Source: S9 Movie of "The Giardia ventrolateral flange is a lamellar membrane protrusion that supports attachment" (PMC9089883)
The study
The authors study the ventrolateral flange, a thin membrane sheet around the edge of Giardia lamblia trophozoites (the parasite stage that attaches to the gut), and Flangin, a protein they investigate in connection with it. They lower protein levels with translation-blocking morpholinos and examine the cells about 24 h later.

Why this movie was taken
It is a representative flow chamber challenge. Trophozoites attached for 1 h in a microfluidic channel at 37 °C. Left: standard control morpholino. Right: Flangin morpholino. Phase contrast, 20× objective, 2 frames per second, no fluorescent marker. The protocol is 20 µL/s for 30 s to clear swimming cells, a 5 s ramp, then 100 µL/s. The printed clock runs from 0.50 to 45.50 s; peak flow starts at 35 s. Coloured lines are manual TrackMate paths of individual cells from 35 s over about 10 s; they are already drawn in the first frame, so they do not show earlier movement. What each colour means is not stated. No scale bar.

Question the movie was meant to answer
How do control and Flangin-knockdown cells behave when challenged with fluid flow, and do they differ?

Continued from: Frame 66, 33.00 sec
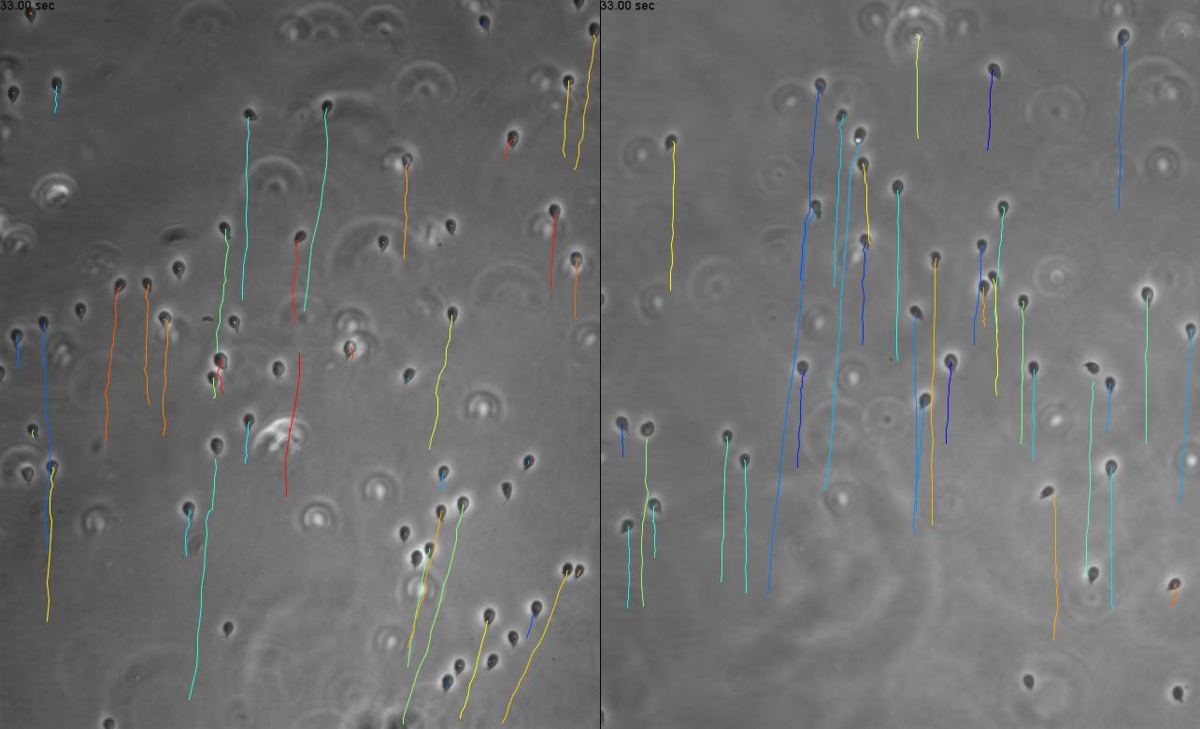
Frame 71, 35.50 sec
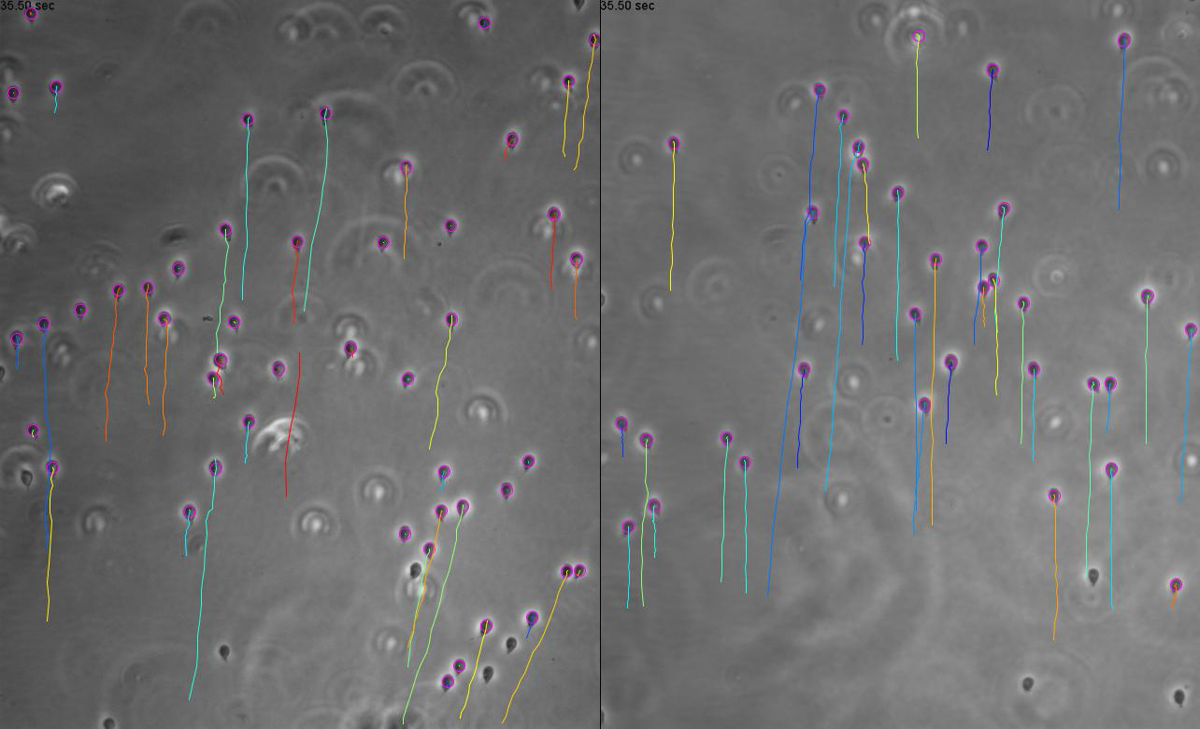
Rising drag is starting to overpower the forces holding cells in place, and both populations respond first by sliding rather than letting go. One control cell creeps slowly downstream, then speeds up as the ramp ends, covering about a body length; an untracked control cell lower in the field does much the same. Several other controls begin slipping by a fraction of a body length, while many neighbours barely move. The sliding cells stay sharply focused, so their discs probably still drag along the wall in partial contact.

Flangin-knockdown cells lose most of their freedom to turn. At least four that lay crosswise at 33.00 or 33.50 s point their tails downstream by 34.50 s, and nearly all tracked cells are aligned by 35.50 s. Drag now seems to outweigh the flagellar beating suggested earlier. Several also shift slightly downstream, some by about half a body length.

Neither population visibly loses a tracked cell, and half a second into peak flow, knockdown cells do not clearly slip more than controls.

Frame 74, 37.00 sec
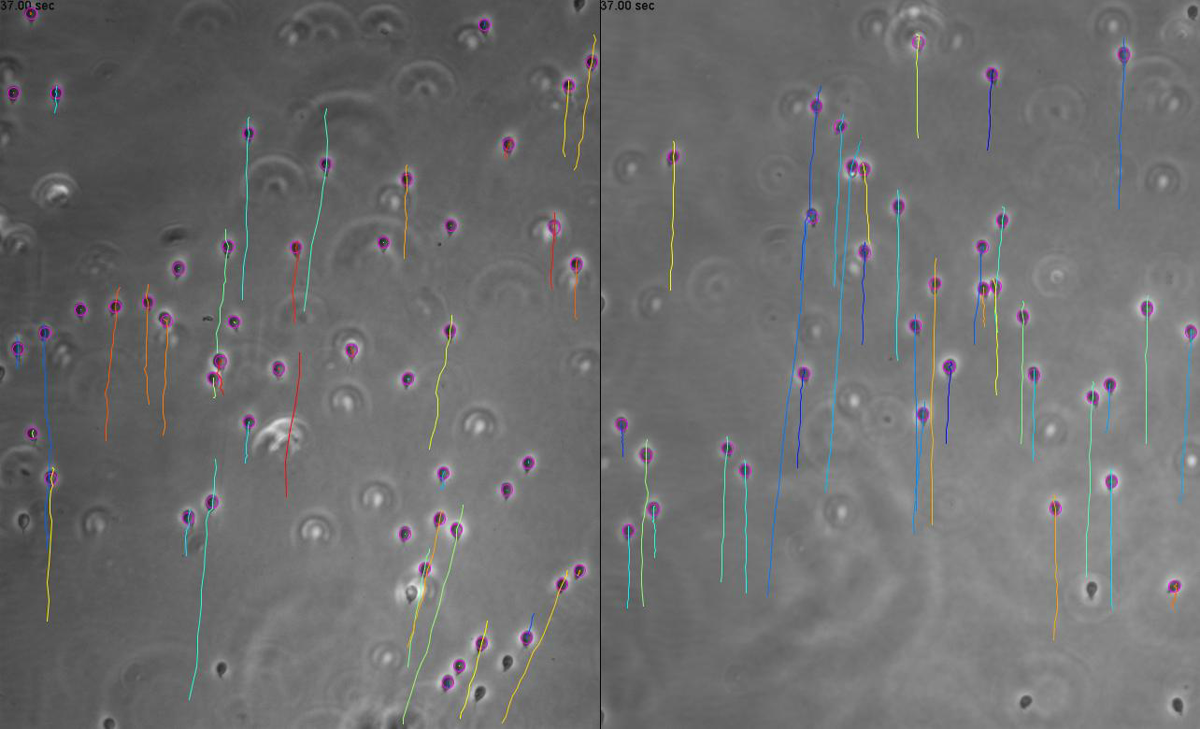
Sustained peak drag now turns slipping into steady downstream sliding, and the first pattern that may separate the populations is how widely that sliding is shared. About four in five tracked Flangin-knockdown cells creep, typically by a third to three-quarters of a body length in 1.5 s; six of 35 barely move. Control cells are more divided: about half stay fixed while others slide, many of them at least as far as the knockdown cells. The farthest mover is a control, which hardly shifts until 36.00 s, then breaks into a fast slide and covers nearly three body lengths by 37.00 s.

In the control pair lying side by side, one cell slides while the other barely moves. Similar local flow therefore meets unequal grip, probably because their discs seal differently. Sliding cells remain sharply focused with tails mostly downstream and no tracked cell visibly lost, so drag probably overcomes friction at the wall before it overcomes adhesion. Less flange contact could make slipping commoner after knockdown, but earlier loose engagement or differences in local flow could contribute.

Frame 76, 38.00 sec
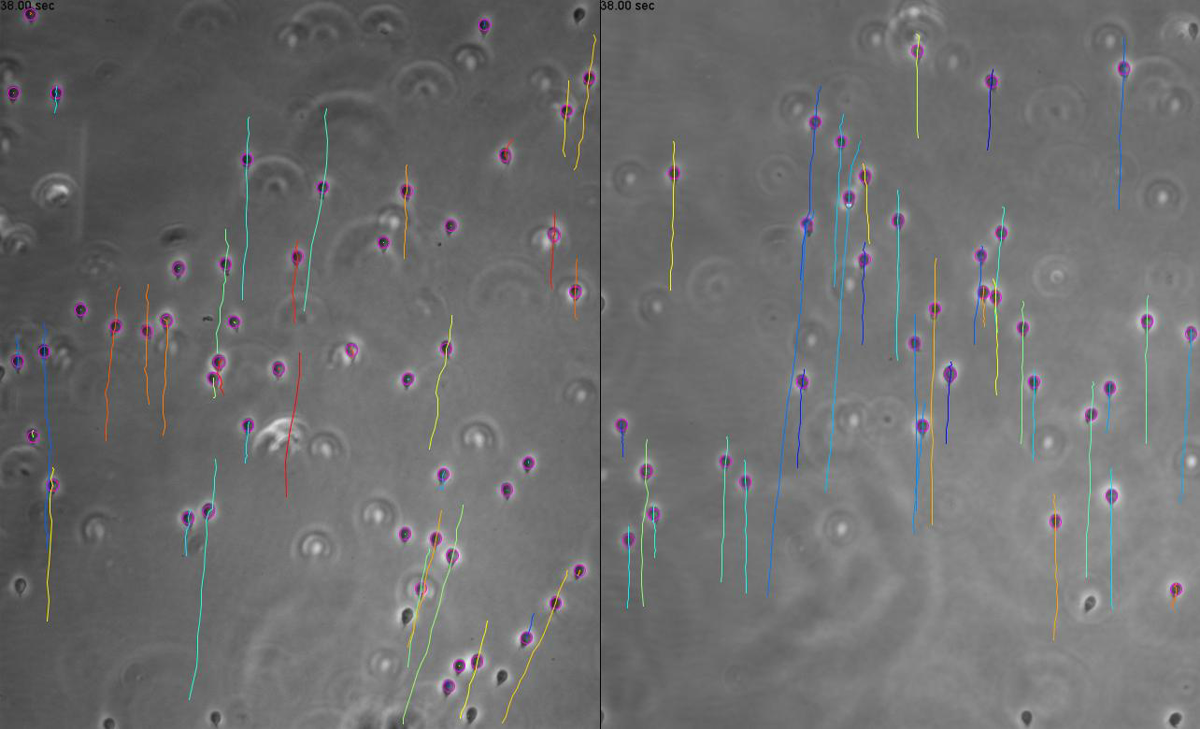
Peak drag keeps pulling both populations along the wall, and the difference between them now looks like one of how many cells slip, not how fast. Over this second about half of the tracked control cells stay essentially fixed, including one whose two neighbours slide about a body length or more. Most Flangin-knockdown cells creep downstream, usually by about a third to one body length; only a few barely move. The faster control sliders match or exceed most knockdown cells, so once grip slips, a normal flange does not guarantee slow sliding.

Two touching knockdown cells separate as one slides nearly two body lengths and the other less than half, so grip varies there too. One untracked control near the side edge slides about three and a half body lengths in this second, quickening from one half-second to the next, so its hold weakens while it slides rather than failing all at once. No tracked cell is visibly lost. Low Flangin probably makes the disc's resistance to slipping less reliable while leaving adhesion largely intact, though local shear could still differ between channels.

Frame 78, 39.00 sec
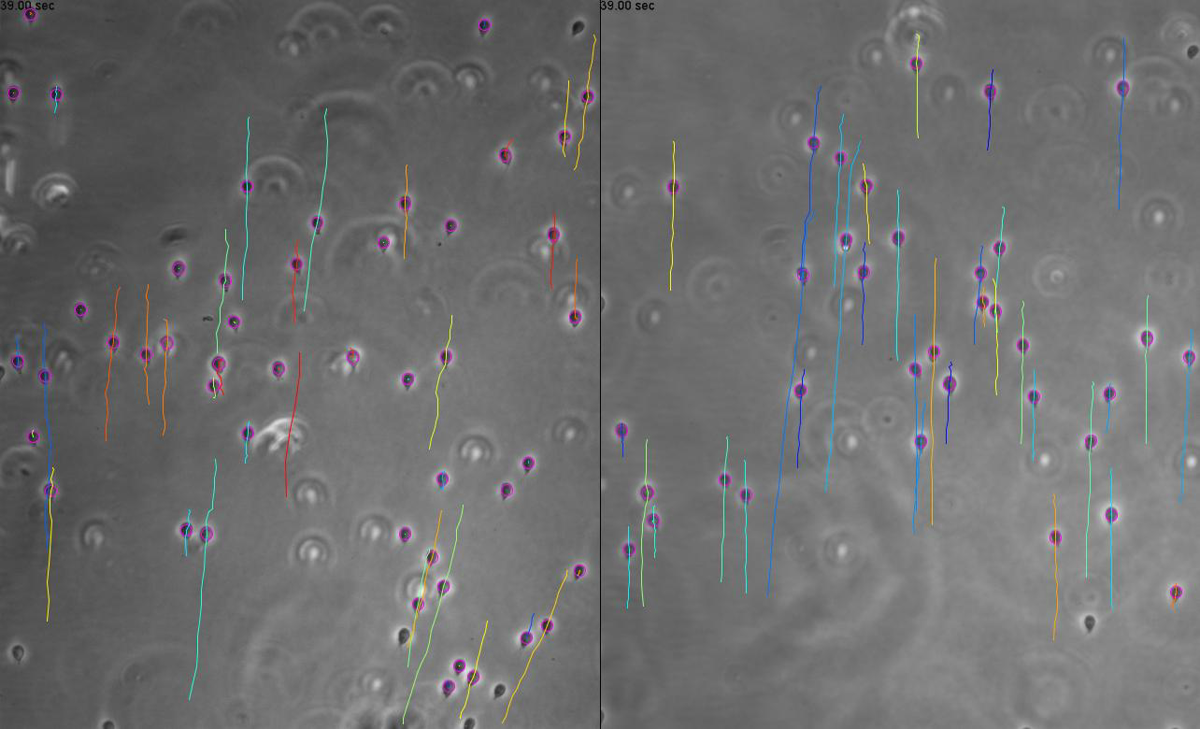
Nearly every Flangin-knockdown cell is now sliding under peak drag, while about half of the tracked control cells still do not move. In this second most knockdown cells creep downstream by roughly half to one body length, and only a few shift less. Three cover two body lengths or more, faster than any tracked control, at a similar pace in both half-seconds. Such steady sliding suggests drag balanced by friction, with the disc and cell edge still close to the wall rather than the cell being swept free.

Control cells that do slip typically go about as fast as knockdown cells, and one untracked control travels more than three body lengths. Fixed controls sit right beside sliding ones, so uneven grip probably matters more there than local flow. All tracked cells stay in focus and none is visibly lost. This strengthens the idea that low Flangin makes resistance to slipping less common without abolishing adhesion, although shear in the two channels could still differ.

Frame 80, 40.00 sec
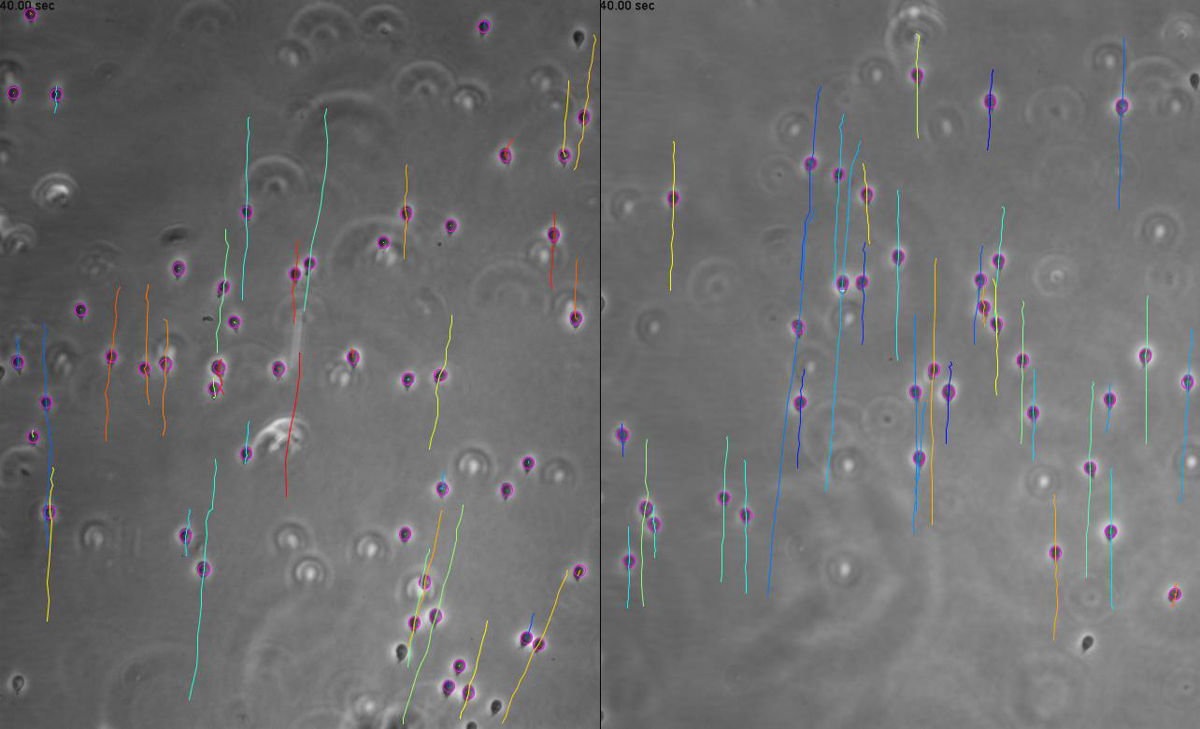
Slipping continues under peak drag, and its prevalence still separates the populations better than its speed does. Nearly all Flangin-knockdown cells slide downstream, mostly by about half to one body length in this second. About half of the tracked controls stay fixed, often close to sliders. The fastest control covers about two body lengths and draws level with a slower neighbour, nearly matching the two fastest knockdown cells, so the speed gap at 39.00 s was not lasting.

Sliding can also be arrested, and so far it is mostly controls that manage it. Six controls that had already slid between about half and three body lengths hold still for the whole of this second, one of them alone near the side edge with nothing beside it to block it. Because flow should be constant and other controls keep sliding, these cells probably regained disc contact or met a stickier patch of wall. Among knockdown cells only one clearly pauses: it moves about a body length by 39.50 s, then stops for half a second, while the two fastest keep a steady pace. No tracked cell visibly detaches, which still favours weaker resistance to slipping after Flangin knockdown rather than lost adhesion.

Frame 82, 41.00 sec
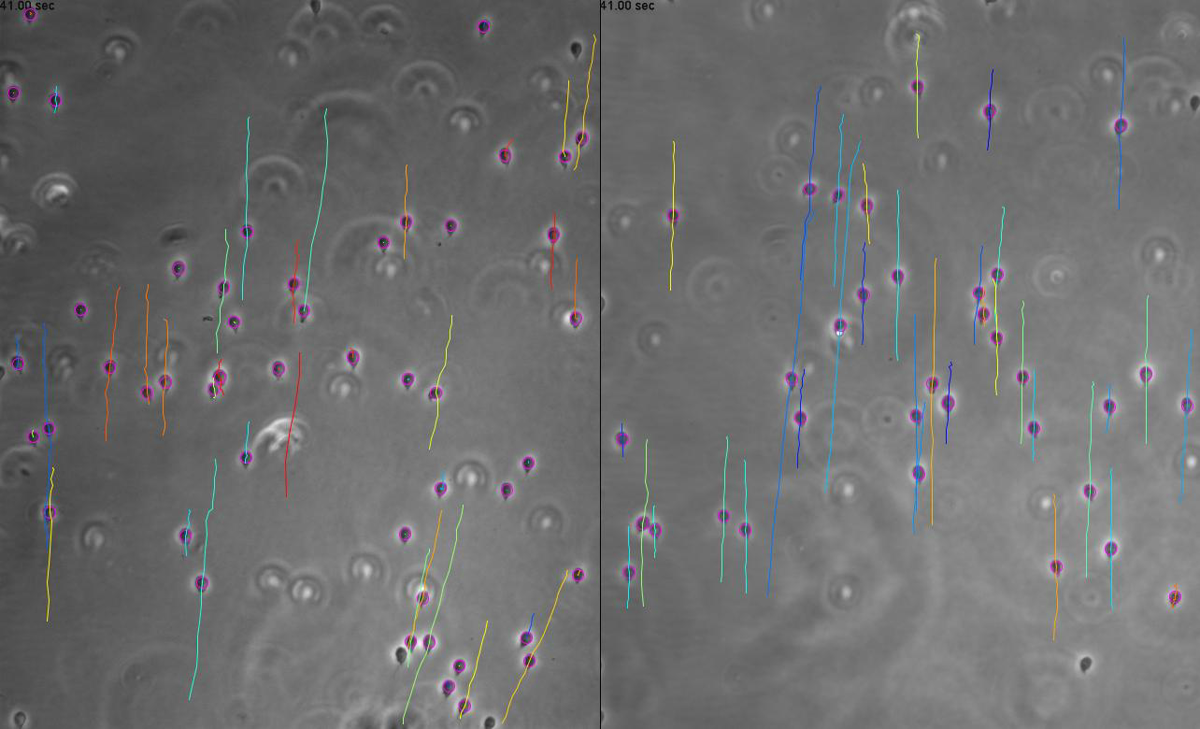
Control cells are regaining their hold under peak drag, while almost the whole Flangin-knockdown population keeps slipping. Nearly three-fifths of the tracked controls do not visibly move in this second, and twelve of those had slid earlier and have now stopped. Most knockdown cells slide downstream by about half to slightly over one body length, and only one in a crowded group is at rest throughout. The two fastest cover more than two body lengths at a fairly steady pace.

Controls that slip can go just as far. The one that had drawn level with a slower neighbour now passes it and speeds up, reaching nearly the pace of the fastest knockdown cells, while controls close by stay fixed. A knockdown pause can be brief: one cell sits still until 40.50 s, then moves about a body length. With flow presumably constant, contact with the wall probably gives way and recovers in stick-slip fashion, with recovery commoner in controls.

No tracked cell is visibly lost, so low Flangin still looks like a weaker brake on sliding rather than lost adhesion.

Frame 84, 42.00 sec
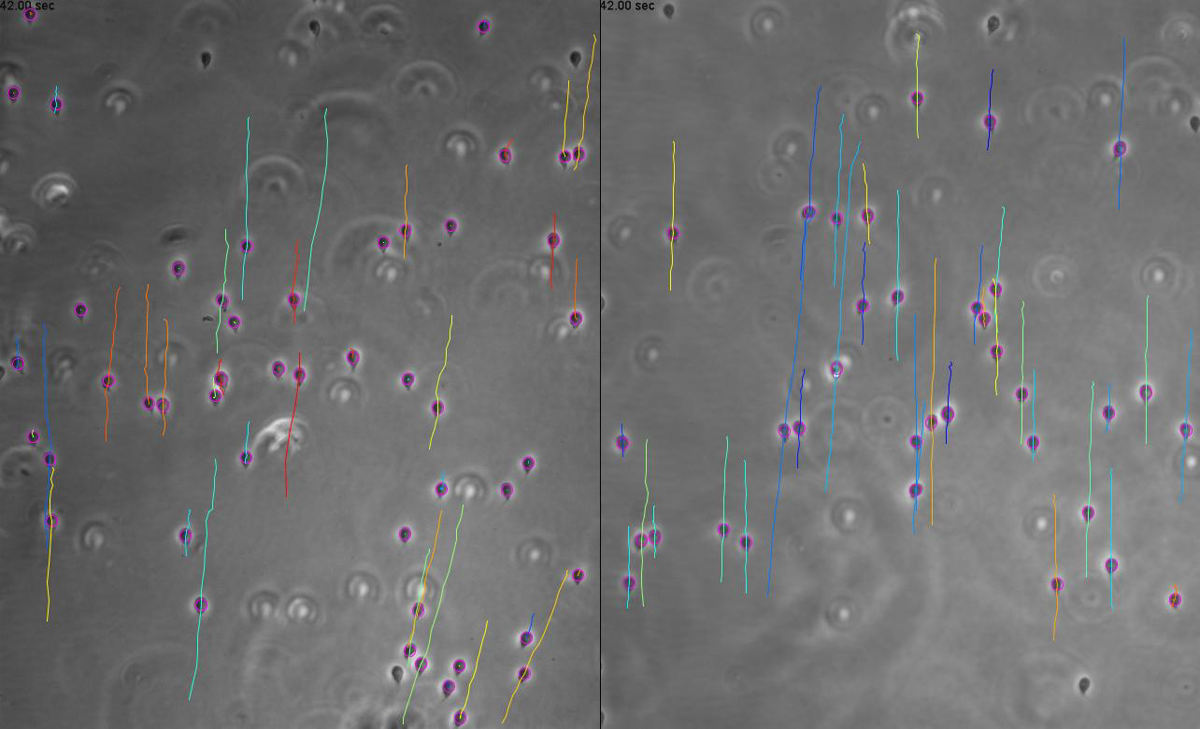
Peak drag still drives two different responses: nearly all Flangin-knockdown cells slide, mostly by about half to slightly over one body length this second, while around half of the tracked controls barely move. Three knockdown cells cover about two body lengths or more, one of them drawing level with a slower neighbour.

The fastest slider, however, is probably a control. The cell that was speeding up at 41.00 s disappears from the end of its path, and a sharply focused cell appears about two body lengths directly downstream by 41.50 s, then slows over the next half second. This is most simply one cell whose grip gave way and partly recovered, with its path split in two, so a path's end need not mean detachment. Release of one cell and arrival of another is less likely.

Untracked cells also enter from upstream in both populations. The contrast therefore remains how commonly cells slip, consistent with less reliable resistance to sliding after Flangin knockdown.

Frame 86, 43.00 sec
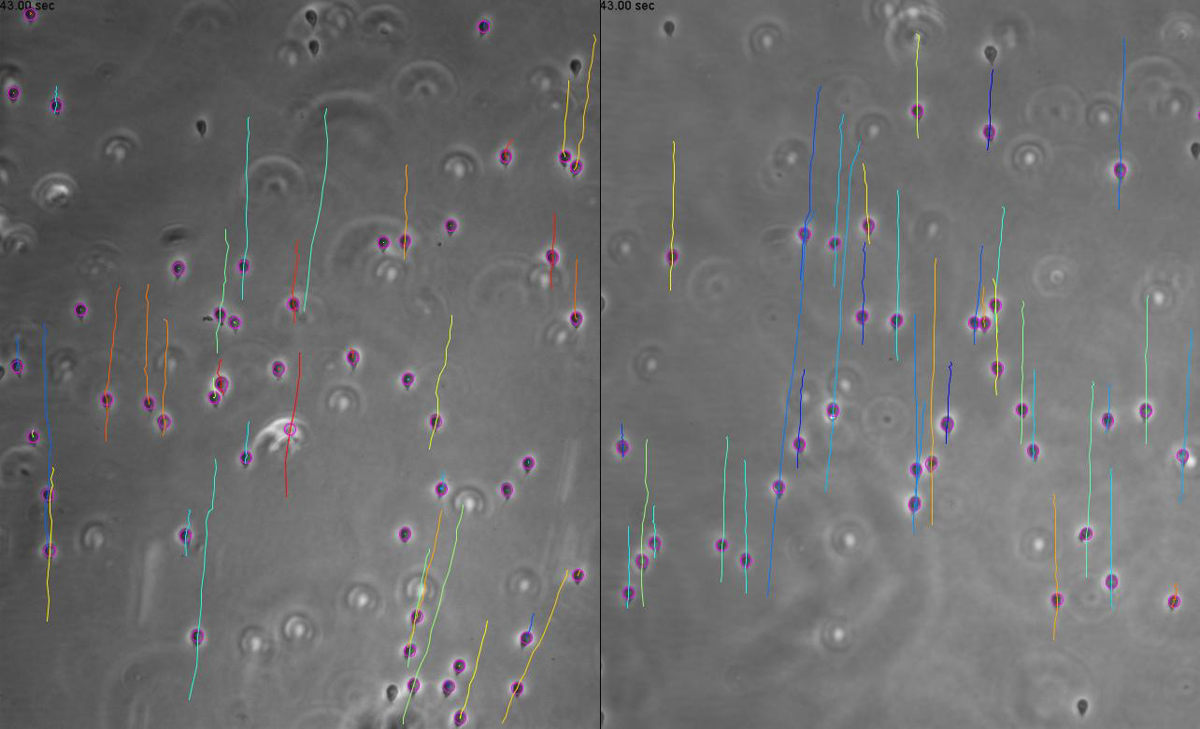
Peak drag keeps the fastest control sliding while many other controls hold. This is the cell whose path was split in two: it has been slipping since just after 36.00 s and now covers about three more body lengths, faster in the first half-second than the second, passing over a bright, crescent-shaped object without stopping. Its brief slowing at 42.00 s was thus only a partial recovery of grip. By contrast, about three-fifths of the tracked controls hardly move, including about 14 of the 31 that had slid earlier, whereas only one of the 35 tracked knockdown cells is at rest. Nearly all Flangin-knockdown cells creep, mostly by half to slightly over one body length. The fastest keeps a steady pace past the slower neighbour it had drawn level with and roughly matches the fastest control. Knockdown thus still looks like more common and more persistent slipping rather than uniquely fast slipping.

Many blurred, ringed bodies in both channels stay put or creep at wall-cell speeds, while free material streaks past the controls, so many of them are probably cells attached to the opposite channel wall. No tracked cell visibly lets go, so adhesion largely persists after Flangin knockdown.

